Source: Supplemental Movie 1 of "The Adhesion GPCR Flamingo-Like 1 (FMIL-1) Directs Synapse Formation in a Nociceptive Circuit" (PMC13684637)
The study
The authors look for genes that set the connections of the PVD sensory neurons with two interneurons, PVC and AVA, in the ventral nerve cord. One gene studied is fmil-1, which encodes an adhesion G protein-coupled receptor.

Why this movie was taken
It is the control animal (not the fmil-1 mutant) in time-lapse imaging of developing PVD. The marker is myristoylated mCherry driven by ser2prom3 in PVD, shown here in orange. A companion movie shows the GFP::RAB-3 presynaptic marker in a control. Synchronized larvae, about 34-36 h after egg laying at mounting (imaging window mid L2 to mid L3), were immobilized with tricaine, levamisole and muscimol and imaged on a spinning disk confocal with a 40x objective. Frames are maximum z projections, one every 3 min for 8 h (161 frames), played at 7 fps (21 min per second). Single panel; no scale bar or clock is visible. The paper notes punctate gut autofluorescence in some other images.

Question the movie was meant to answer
Where and when does the PVD marker signal change over the imaging period in a control larva?

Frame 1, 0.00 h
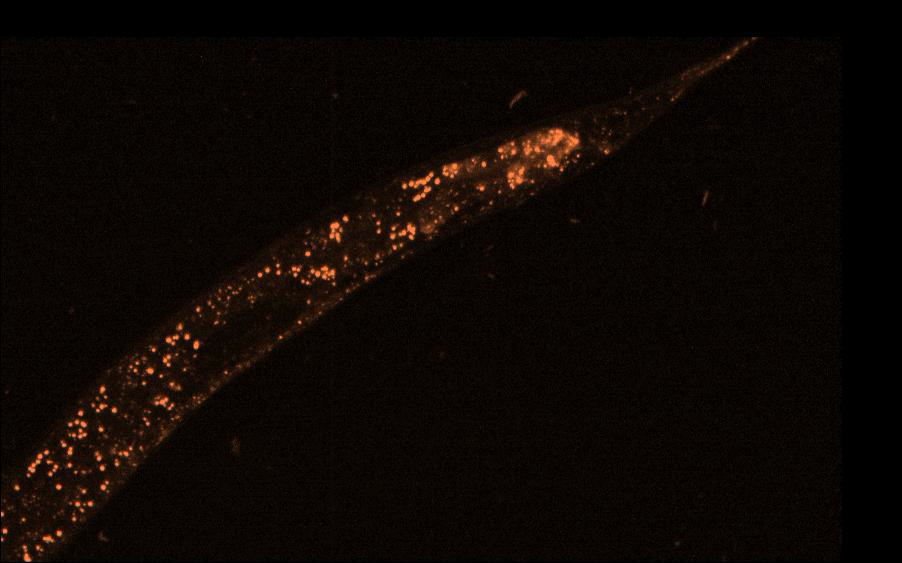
The PVD neurons are a left-right pair of polymodal nociceptors that detect harsh touch. From other work, each arises postembryonically in the posterior lateral body during L2. It sends primary dendrites forward and backward along the flank and an axon down to the ventral nerve cord, where it synapses onto AVA and PVC, command interneurons for backward and forward movement. Menorah-like dendritic branches are added through later larval stages. Myristoylation anchors mCherry to the plasma membrane, so once ser2prom3 is active the marker should trace this growth. This control sets the normal timetable against which loss of FMIL-1 can be judged.

At the start, PVD has not yet built an outline that can be recognized here: no continuous process runs along the flank. The intestine instead supplies most of the signal, as round granules that fill its length and crowd together where the gut ends ahead of the tapering tail. These are probably autofluorescent lysosome-related organelles, not synapses or branches. A faint, granular patch in the posterior body could be an early PVD soma, but gut signal is equally plausible. The weak, beaded line along the probable ventral side cannot yet be assigned to an axon.

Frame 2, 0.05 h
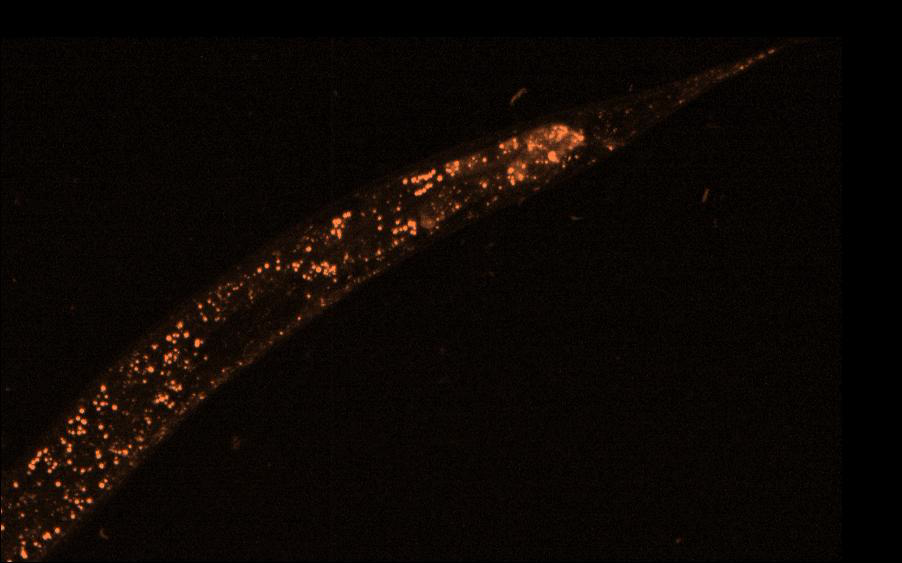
PVD shows no detectable growth over these three minutes, and still no continuous process runs along the flank. The larva only settles slightly in its mount: the tail straightens and the body shifts a little, while the gut granules keep nearly the same neighbours. Organelles that move with the body and do not rearrange fit stable storage granules inside the intestinal cells of a paralysed animal.

The faint patch in the posterior body persists beside the same granule cluster and now looks rounder and smoother than the granules around it. That makes a PVD soma with weak early reporter somewhat more plausible, but the sharper outline probably comes from the body's shift rather than new mCherry, which would hardly accumulate this quickly. The beaded ventral line remains broken, so it still cannot be called an axon.

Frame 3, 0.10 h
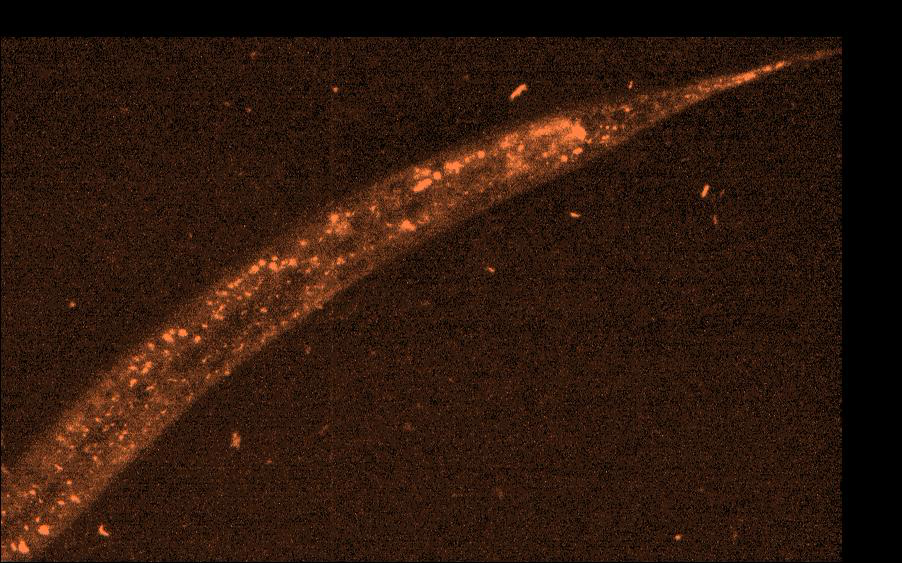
PVD still shows no new process, and the sudden brightening of the whole larva is not ser2prom3 switching on. The empty medium and the debris around the animal brighten too, so the exposure or display scaling changed. Reporter expression would rise in PVD alone, not across the body wall out to the tail tip.

The intestinal granules do change: fewer stand out from the diffuse body signal, and many look smeared or stretched, with their clusters partly rearranged. The larva may have shifted or rolled slightly because paralysis is not yet complete, or the imaged depth may have moved so that part of the gut is now out of focus. Either would blur some granules and bring others into view. Bleaching is harder to judge, because the changed scaling prevents a measurement.

The faint posterior patch can no longer be separated from its surroundings, which weakens my earlier leaning toward a PVD soma. The granules along the probable ventral side still form no continuous axon.

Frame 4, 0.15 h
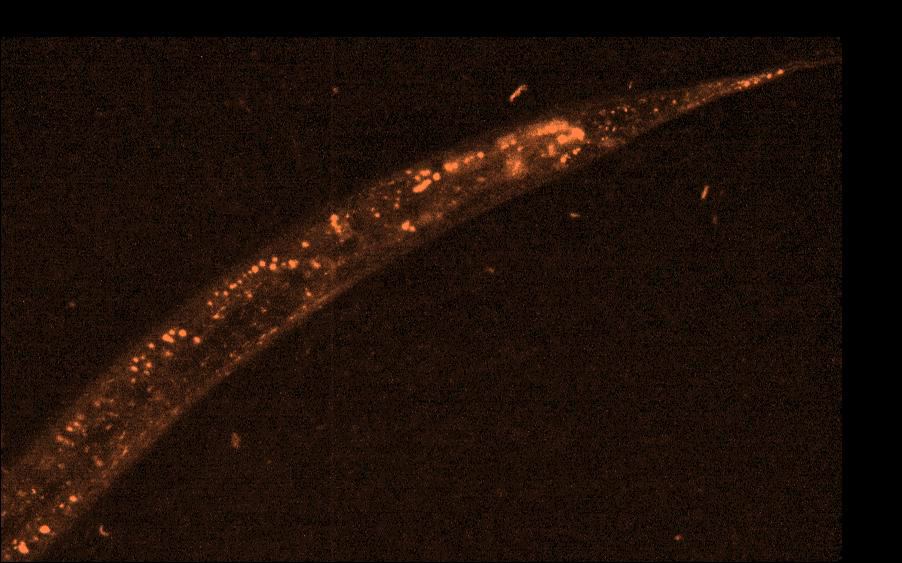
PVD still shows no definite growth. The larva has mostly settled after its brief shift, and the larger intestinal granules are round and separate again. The gut is not fully back, however: in its forward part only about 90 granules stand out, against about 150 at 0.05 h. Storage organelles would not vanish in six minutes, so some of the gut probably lies outside the sharply imaged depth, through a focus change or a slight roll. Motion may explain the smearing at 0.10 h but not this lasting loss, and bleaching is unlikely because the granules that remain are bright. Medium and body dim together, so the fall in overall signal is again scaling or exposure, not loss of mCherry.

A diffuse patch just ahead of the gut's end can be made out again, so a weakly labelled PVD soma remains possible, although out-of-focus gut signal would look similar.

Along the probable ventral side, short streaks now line up into a thin, nearly continuous stretch at mid-body. A neurite in the ventral cord could look like this, but so could the body-wall edge or aligned granules seen at a new depth. Three minutes is too short for an axon to grow that far, so this stretch probably became easier to see rather than being newly built.

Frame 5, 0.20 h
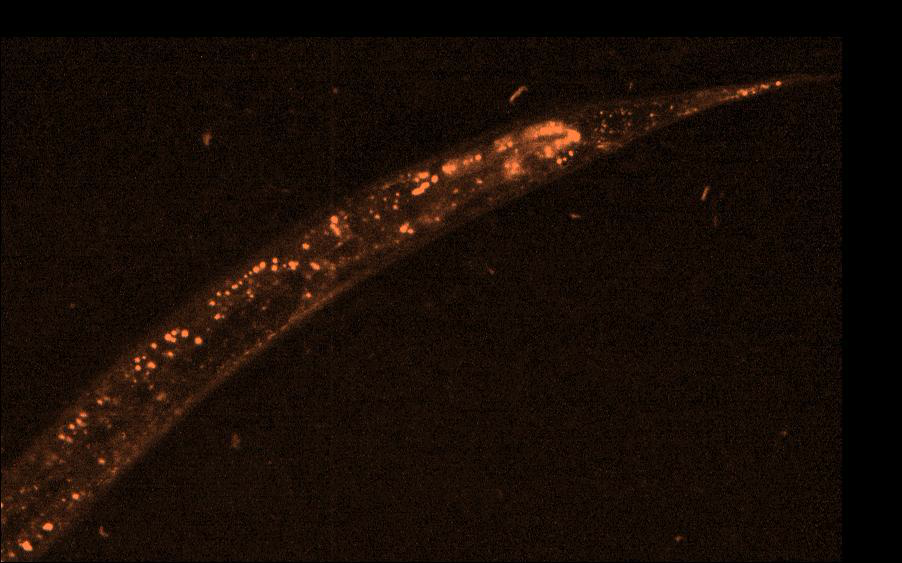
PVD still adds no process that can be recognized. The tail swings slightly toward the probable ventral side while the trunk stays almost still, so the paralysed larva is probably still relaxing in its mount. Intestinal granules keep their chains and clusters, as expected of storage organelles carried passively with the body.

The thin mid-body stretch near the probable ventral side remains in the same place relative to nearby granules. Its persistence makes a chance alignment less likely, but a body-wall edge could persist too, and it neither lengthens nor connects to a soma.

The posterior patch also persists, more compact and with a granular edge. It could be a weakly labelled PVD soma, but it lies so close to the gut's bright end, where two bands flank a dark slit that is probably the lumen, that intestinal autofluorescence explains it equally well. Its sharper contrast accompanies a darker background, so it does not show new mCherry.

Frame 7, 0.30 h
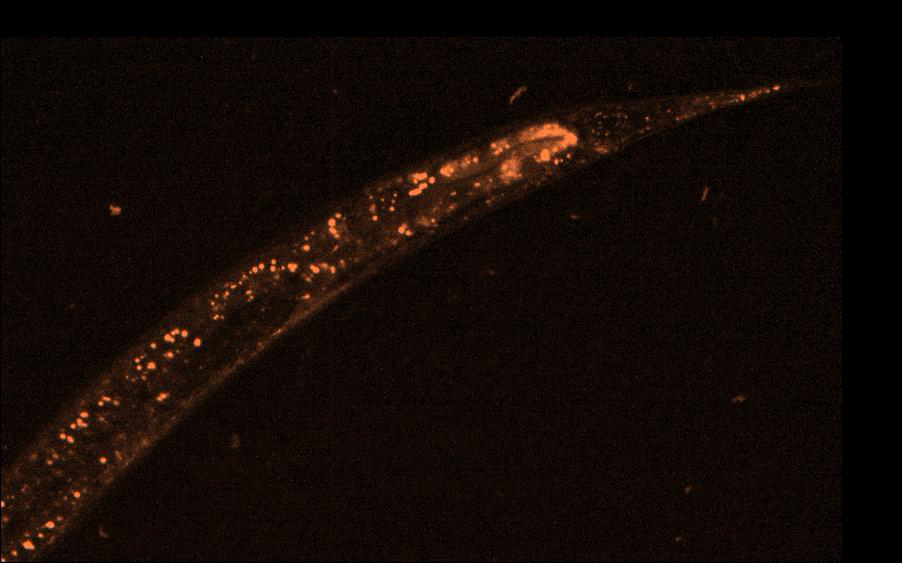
PVD still shows no new process over these six minutes, and the reporter gives no clear sign of switching on. The tail dips slightly toward the probable ventral side and then partly recovers, while the posterior gut shifts a little forward. These small, partly reversible movements fit residual relaxation or weak muscle activity in an incompletely paralysed larva, rather than growth.

The posterior intestine now shows its probable lumen as a longer dark slit between two autofluorescent bands. A slight roll or change of focus probably revealed more of it, since the neighbouring granules keep their grouping. The candidate soma stays beside this slit on its probable ventral side and moves with the gut. Its coarse, granular texture slightly favours intestinal autofluorescence, although a soma overlapped by gut granules in projection would look similar.

The thin mid-body line also persists without extending or reaching that patch, so it still cannot be identified as a PVD axon.

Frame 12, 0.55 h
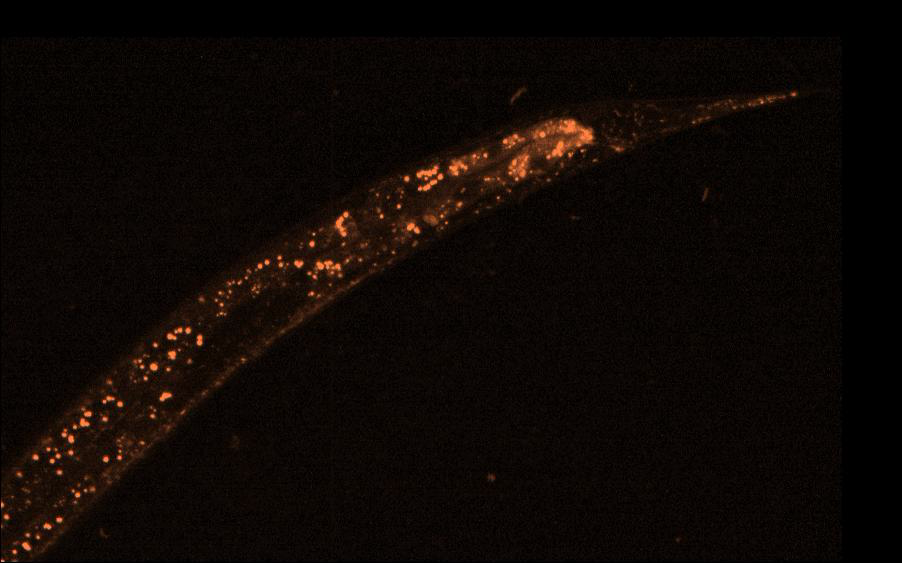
The larva slowly lengthens in its mount, and PVD still adds no recognizable process. Tissue at mid-body barely moves, the hind gut slides tailward, and the tail tip moves farthest. This graded shift means the trunk is extending rather than simply drifting. Levamisole contracts body-wall muscle while muscimol relaxes it, so the muscle is probably easing out of an initial contraction. Growth seems too slow to explain most of it in 15 minutes.

The patch beside the gut lumen now resolves into clustered granules as it travels with the gut, so it is probably intestinal, and I would drop it as the leading soma candidate. Farther forward, toward the probable ventral side, a smoother oval body beside a bright granule pair becomes clearer. It was already faintly visible at 0.30 h and could be a PVD soma, but defocused gut or another cell remains possible. The background darkens too, so its contrast does not prove mCherry is accumulating. The mid-body line persists without reaching it.

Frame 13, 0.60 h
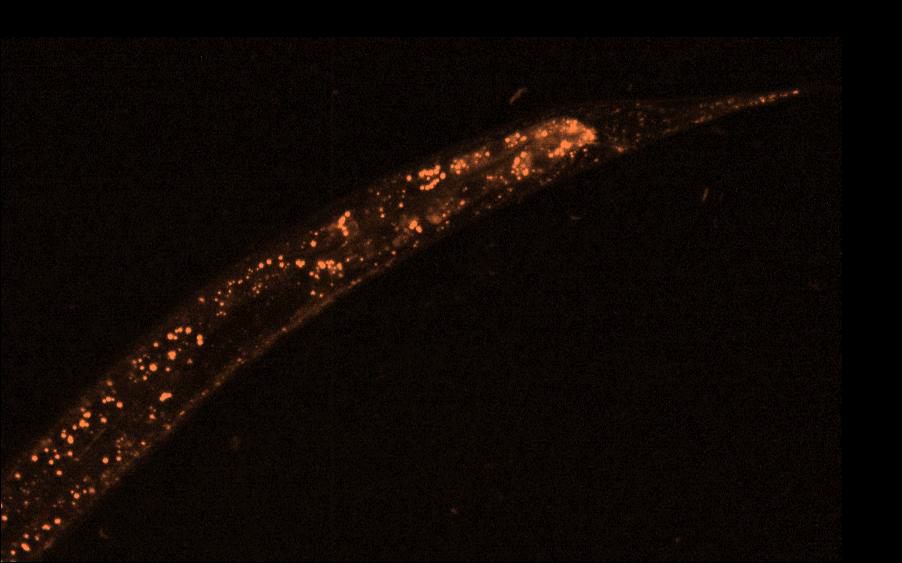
PVD still sends out no recognizable process, and the larva's slow extension continues only weakly: the posterior gut and tail tip creep slightly tailward while mid-body tissue hardly moves. That fits body-wall muscle still easing toward a resting length.

The oval soma candidate travels with the neighbouring bright granule pair, so it is a real structure in the tissue rather than noise. It is no brighter, though, and now merges into a hazy strip of small granules behind it. Similar faint, rounded patches lie near other intestinal granules, which makes defocused gut a stronger explanation and weakens the case for PVD. A soma switching on ser2prom3 should gain signal steadily and then grow a neurite, and neither is visible.

Beside the gut lumen, the cluster I dropped as a soma candidate separates further into distinct round granules, supporting its intestinal identity. The mid-body line still hugs the probable ventral edge without joining any cell body.

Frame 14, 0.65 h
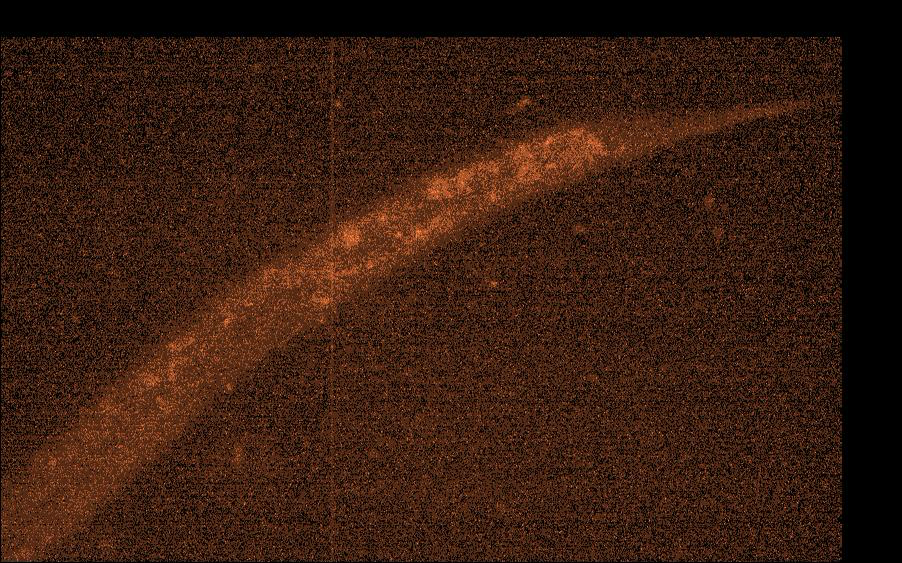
PVD cannot be read at this time point, and nothing suggests that ser2prom3 has switched on or that a neurite has grown. The intestinal granules swell into soft blobs while specks in the medium also blur and shift with the larva, so the focal plane or stage probably slipped. The raised background and noise in empty medium point to rescaling of a weak image, not new mCherry.

The gut itself has probably not changed: its main granule clusters remain recognizable as hazy patches in the same order up to the gut's end. Most of the apparent tailward displacement is shared with the medium, so it does not show further muscle relaxation. The longer-looking tail is probably its faint tip made visible by the rescaling.

The oval soma candidate and mid-body line are lost in the blur, which says nothing about either. A milder focus slip could also explain the smearing at 0.10 h, which I had attributed mainly to larval motion.

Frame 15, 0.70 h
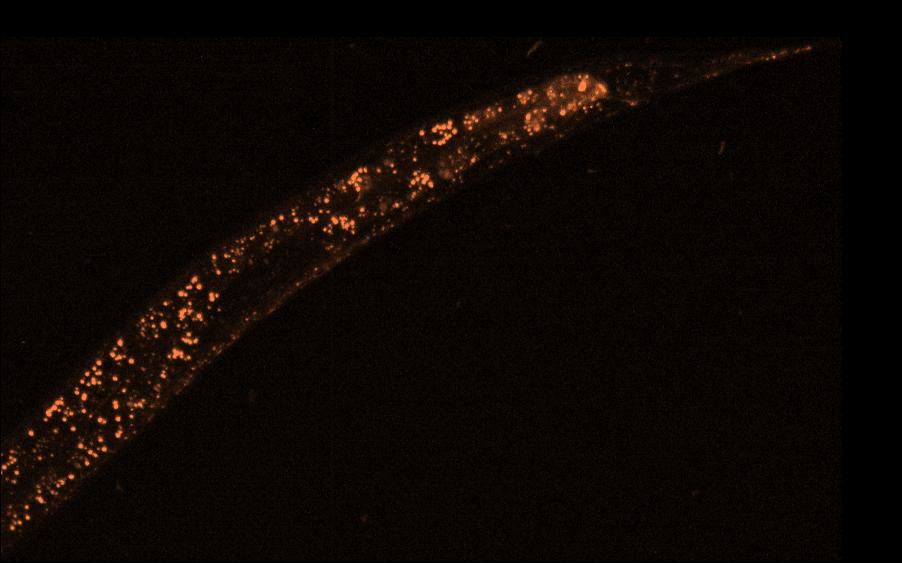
PVD still has no recognizable process now that focus has returned, so the blur at 0.65 h hid no growth. The medium's specks and the larva shift together between the two frames, which makes this a stage and focus correction, not muscle movement. Intestinal granules are round again and hold the same order up to the gut's end, as expected of stable storage organelles. In the forward gut about 140 now stand out, up from about 100 at 0.60 h and close to the number at 0.05 h. The granules missing since 0.10 h were therefore hidden by depth or focus, not lost or bleached.

A hazy, rounded body lies beside a tight granule cluster in the posterior gut, close to where the oval candidate was. It is no brighter than other soft patches nearby, including one beside a cluster farther forward, so defocused intestine remains at least as likely as a PVD soma.

The line along the probable ventral edge at mid-body is clearer but still beaded, and joins no cell body. Similar puncta run along the tail well beyond the intestine, so not every granule is intestinal. Some are probably epidermal, and that source could also explain the ventral line without a PVD axon.

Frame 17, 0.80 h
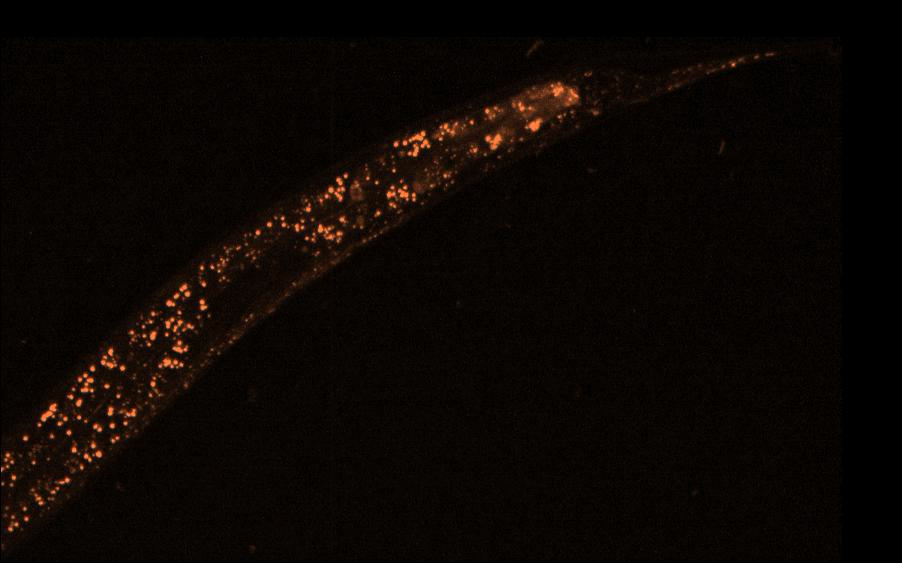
PVD still shows no recognizable process, but the larva shortens abruptly. After a slight further tailward creep, the gut's end and tail tip pull forward within three minutes. The displacement is largest at the tail and small toward mid-body, while specks in the medium stay put, so this is body movement rather than stage drift. Body-wall muscle probably contracted, meaning paralysis is incomplete; that corrects my picture of steady relaxation toward a resting length.

The movement also separates tissues. The soft, rounded patch beside the forward granule cluster now stands clear of those granules, having moved forward less than they did, probably because it lies at another depth or outside the gut. The oval candidate farther back keeps close to its granule cluster. Either could be a PVD soma, and the two could even be the left-right pair, but neither brightens convincingly or sends out a neurite, so intestinal signal or other cells remain possible. The beaded ventral line joins neither.

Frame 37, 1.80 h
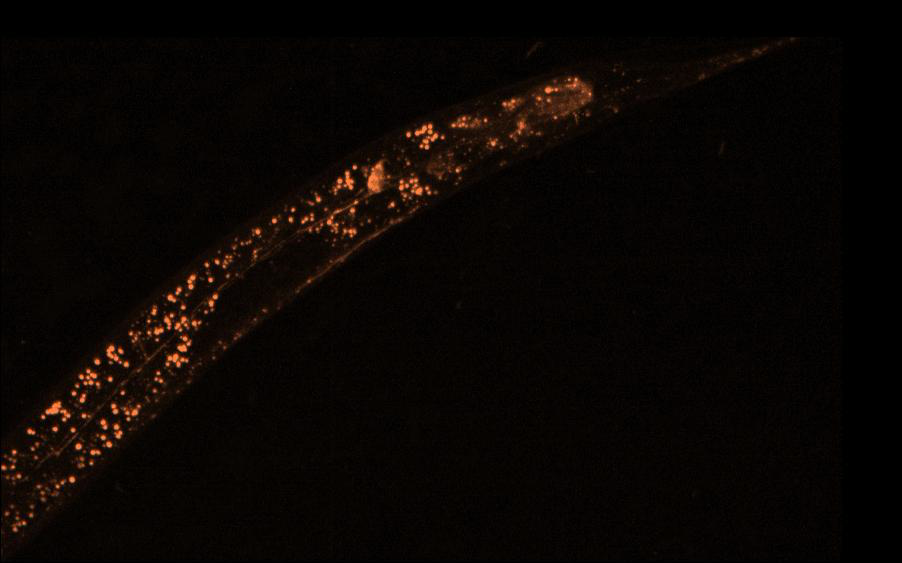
PVD is now identifiable: the soft patch beside the forward granule cluster is its soma. It brightens steadily from about 0.95 h into a compact, bright cell body while many gut granules hold steady or dim, so mCherry is accumulating rather than the image being rescaled. The oval candidate farther back stays faint; it could be the other PVD at greater depth, or intestine.

A thin process runs forward from the soma. A short stretch shows by about 1.15 h, and by 1.80 h it can be followed along the flank nearly to the edge of the view, as expected of the anterior primary dendrite. No growing tip is seen advancing, so the dendrite was probably already there and is filling with labelled membrane, though some growth is possible. My earlier notes took invisibility too readily as absence of growth.

The ventral line also becomes smoother and brighter, which strengthens the case for a PVD axon in the cord, but its connection to the soma is still not clear. No menorahs are recognizable.

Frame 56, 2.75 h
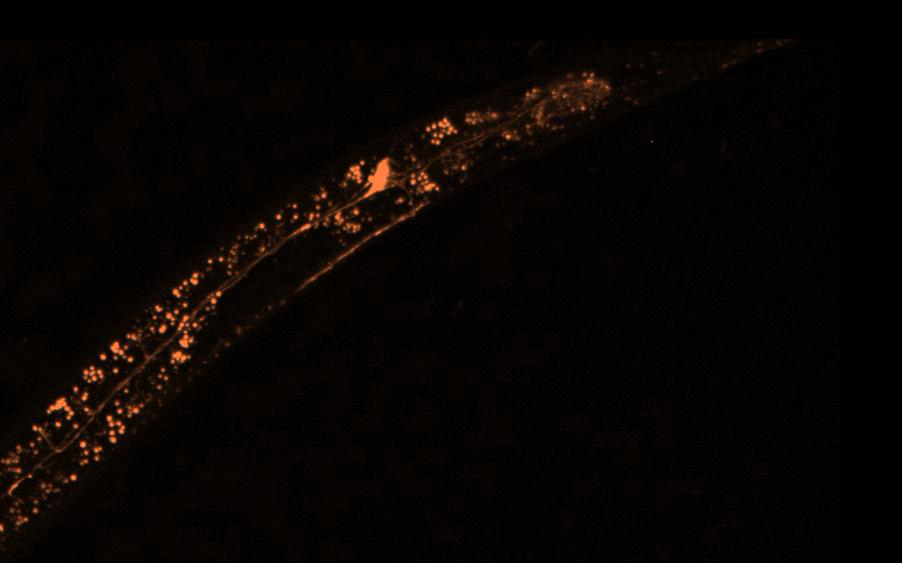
PVD now reads as a polarized neuron because mCherry keeps accumulating and labels its processes. The soma reaches display saturation by about 2.0-2.1 h, so any further rise there cannot be read. The cord segment keeps brightening while gut granules hold or dim slightly, which shows that labelled membrane is still building up, probably through continued ser2prom3 output. The anterior primary dendrite thickens and becomes nearly continuous to the edge of the view. A posterior process, hinted at from about 1.95 h, is clear by 2.60 h running toward the gut's end.

From about 1.95 h, a thin arc also appears between the soma region and the rear of the ventral line. That makes the smooth part of the line very probably the PVD axon in the cord; the scattered puncta ahead of it keep their places without joining it and may still be epidermal. The axon's front end stays near mid-body as it brightens, so labelled membrane is probably filling an existing axon; slow growth cannot be excluded.

A second strand beside the anterior dendrite could be its left-right partner. The rear oval candidate never brightens, favouring intestine. Short spurs farther forward may be early side branches, but no menorahs are evident.

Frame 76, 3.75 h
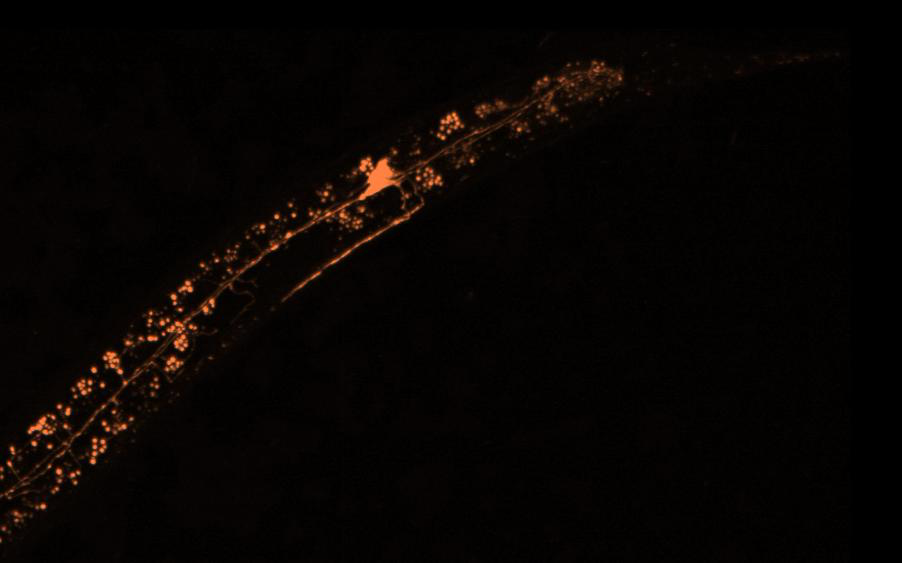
PVD has moved from filling with marker to building its arbor: the anterior primary dendrite is sending out secondary dendrites. One thin ventral branch ahead of the soma is faint and short at about 3.05 h, grows toward the ventral side, and by 3.25-3.45 h its tip turns to run forward along the body, advancing again by 3.75 h. A second ventral sprout leaves the parent dendrite close to its base at about 3.60 h. Because the parent dendrite was already well labelled, this is probably real outgrowth rather than delayed filling. Other fine branches farther forward also lengthen, so the earlier spurs were probably secondary branches. In other work, guidance by skin-derived SAX-7, MNR-1 and muscle-derived LECT-2 acts through the dendritic receptor DMA-1 [PMC5079751]. No complete menorahs are recognizable.

The axon's path is now clear, dropping from the soma region and turning forward in the ventral cord. A late shift or roll separates two descending strands, which could be the left and right PVD axons, and two strands remain distinguishable along the anterior flank. Only one soma can be resolved, however, so the pairing is an inference. The cord segment brightens, but its front end holds its place until the late shift, so it shows no clear growth.

